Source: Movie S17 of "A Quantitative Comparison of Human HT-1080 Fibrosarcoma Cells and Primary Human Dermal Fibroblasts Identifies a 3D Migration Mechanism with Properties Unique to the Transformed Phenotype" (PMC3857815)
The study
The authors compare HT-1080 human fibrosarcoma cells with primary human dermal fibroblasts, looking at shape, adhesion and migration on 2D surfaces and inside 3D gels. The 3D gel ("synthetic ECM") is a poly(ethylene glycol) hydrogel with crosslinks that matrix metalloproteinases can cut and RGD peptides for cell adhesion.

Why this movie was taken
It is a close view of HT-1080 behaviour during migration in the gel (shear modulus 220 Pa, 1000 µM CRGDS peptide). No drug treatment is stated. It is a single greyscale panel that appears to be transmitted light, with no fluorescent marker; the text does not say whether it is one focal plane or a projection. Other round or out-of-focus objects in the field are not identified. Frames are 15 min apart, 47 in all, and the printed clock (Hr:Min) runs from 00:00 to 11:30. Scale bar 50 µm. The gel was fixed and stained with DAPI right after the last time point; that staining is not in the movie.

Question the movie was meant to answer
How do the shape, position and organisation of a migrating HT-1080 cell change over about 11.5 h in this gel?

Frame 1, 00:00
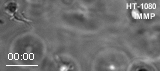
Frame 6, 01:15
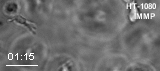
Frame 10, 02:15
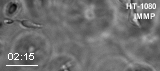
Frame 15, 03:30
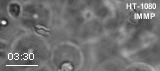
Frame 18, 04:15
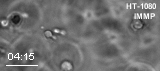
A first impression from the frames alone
The slender 'parent' may already be a fragment that left the round body, making the later split a second-generation event. Frames: at 00:00 the branched part touches or overlaps a rounded 15-20 µm body, and a clear gap opens only by 01:15. The round body keeps its size and hardly moves for hours. The notes treat the pair as neighbours or recent sisters. Inference: the round body could be the nucleated cell and the slender lineage a motile fragment shed as the movie begins. Neither later unit would then need a nucleus, and the summary's question of which one is anucleate would change to whether either has one. Against this, the rear unit rounds to about 14 µm, large enough to hold a nucleus.

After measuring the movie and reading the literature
The slender cell already carries the nucleus
A slender tumour cell starts the movie touching a round neighbour, but in this one case it is not a nucleus-free piece of that neighbour: after it splits in two, its rear half can be followed to the last frame, where the paper's DNA stain shows a nucleus in it.

What cannot be tested comes first: the DNA of the round body and the frames before 00:00 are not published, so how the two cells came to touch stays open. What can be tested is whether the slender cell lacked a nucleus, and for this one cell the answer is no.

The first reader saw a branched, slender HT-1080 cell touching a round dark body and asked whether it was a nucleus-free fragment of that body, which would make the later split a second-generation event.

The contact is real as an image. In frame 1 the outlines meet without a resolved gap; a halo separates them in the profile from frame 2, and the gap is clear to the eye by frame 6. The round body's core is about 14-16 µm; it stays within about 5 µm for 2.5 h and moves about 16 µm between 03:30 and 04:00. Contact and overlap in depth cannot be told apart.

The interpretation needs both later halves to lack a nucleus. I followed the rear half through all 31 frames from 17 to 47: no step exceeded 11.8 µm, and in 28 of 28 testable steps it was nearer its own last position than the front half's, though narrowly at the split. It ends just above the bright ring, where Figure S11E shows DAPI; the front half shows none. Exchanging the halves would not save the claim, since a nucleus in either refutes it. Only a swap with an outside cell would. The riskiest point is the ring crossing at frames 38-39, where contrast reverses; steps there are 6-7 µm. That the nucleus was in the cell from frame 1 is inferred from continuity.

The hind process points left and stretches to a bead at the left edge before the tether goes. Against me: my path test scored the route to the round body as high as the real tether. It follows cell edges, so I discard it; lack of a second tether rests on inspection.

In none of 5 other movies did I see the proposed sequence. S3 shows mitotic daughters parting, S18 has a later V-shaped split without nuclear scoring, and S19's split retracts.

Neighbours or recent sisters both remain possible. The nearest known work is the source paper itself, which scores this very cell; PMC10723291 gives the same principle in worm distal tip cells. One detail remains, in one cell: a rear bead is left before the front piece separates. The source's general statement on shed fragments nearly covers it. I score the finding low.

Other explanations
1. First reader's reading, slender parent is an anucleate fragment: about 0.02. For: contact at 00:00, nothing earlier recorded. Against: DAPI-positive rear unit, the reader's own stated refuter; trailing tether leads left, not to the round body. Would need a swap with an outside cell.
2. Recent sisters after mitosis: about 0.25. For: contact, similar size; in S3 daughters part and become slender in about 1-1.5 h. Against: there both daughters elongate, here only one is spread. Birth not filmed: untested.
3. Unrelated neighbours or overlap in depth: about 0.7. For: many other cells in the field; hind process points left. Against: no gap at all in frame 1, and no arrival filmed.
4. Round body is itself the nucleus-free piece of the slender cell: about 0.03. For: its DAPI is not shown. Against: about 15 µm across, and it later moves; neither proves a nucleus.

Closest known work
Nearest: PMC3857815 (source, opened): same cell, same split, with the DAPI that settles the question; it does not discuss contact with the round body. PMC10723291 (opened at keyword passages): C. elegans distal tip cells fragment while migrating under Rac-pathway loss, nucleus in only one of two structures in 19/19 bifurcated gonads, and the enucleate patch can still lead a branch; same principle, different organism, a mutant. PMC12376581 (abstract in search only, not opened): circulating tumour cells shed nuclei-free fragments under shear. Yount et al. 2007 (glioma IMMPs) known only as cited by the source; not found in PMC. Left as new: nothing of substance; only the unremarked touching at 00:00.

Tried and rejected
Automatic tracking merged rear and front units and jumped to the ring at frame 47; a first hand-seeded track skipped six frames; replaced by every frame 17-47. Hand seeds follow my eye and are not independent. Automatic slender-cell size and position were contaminated by background and are not used. Minimum-path tether test: the real tether scored high (10.7-14.3), but the route to the round body scored as high (8.2-14.4, above the 95% null in 6 of 7 frames). Taken at face value this goes against my reading; the paths can follow cell edges and are broken by halo (negative minima), so the test does not discriminate, and absence of a tether to the round body rests on inspection only. Gap measure not monotonic. S4 viewed for the same field: not recognised by eye, no registration done. Round body's dark area growth after frame 35 is probably defocus or merging, not used.

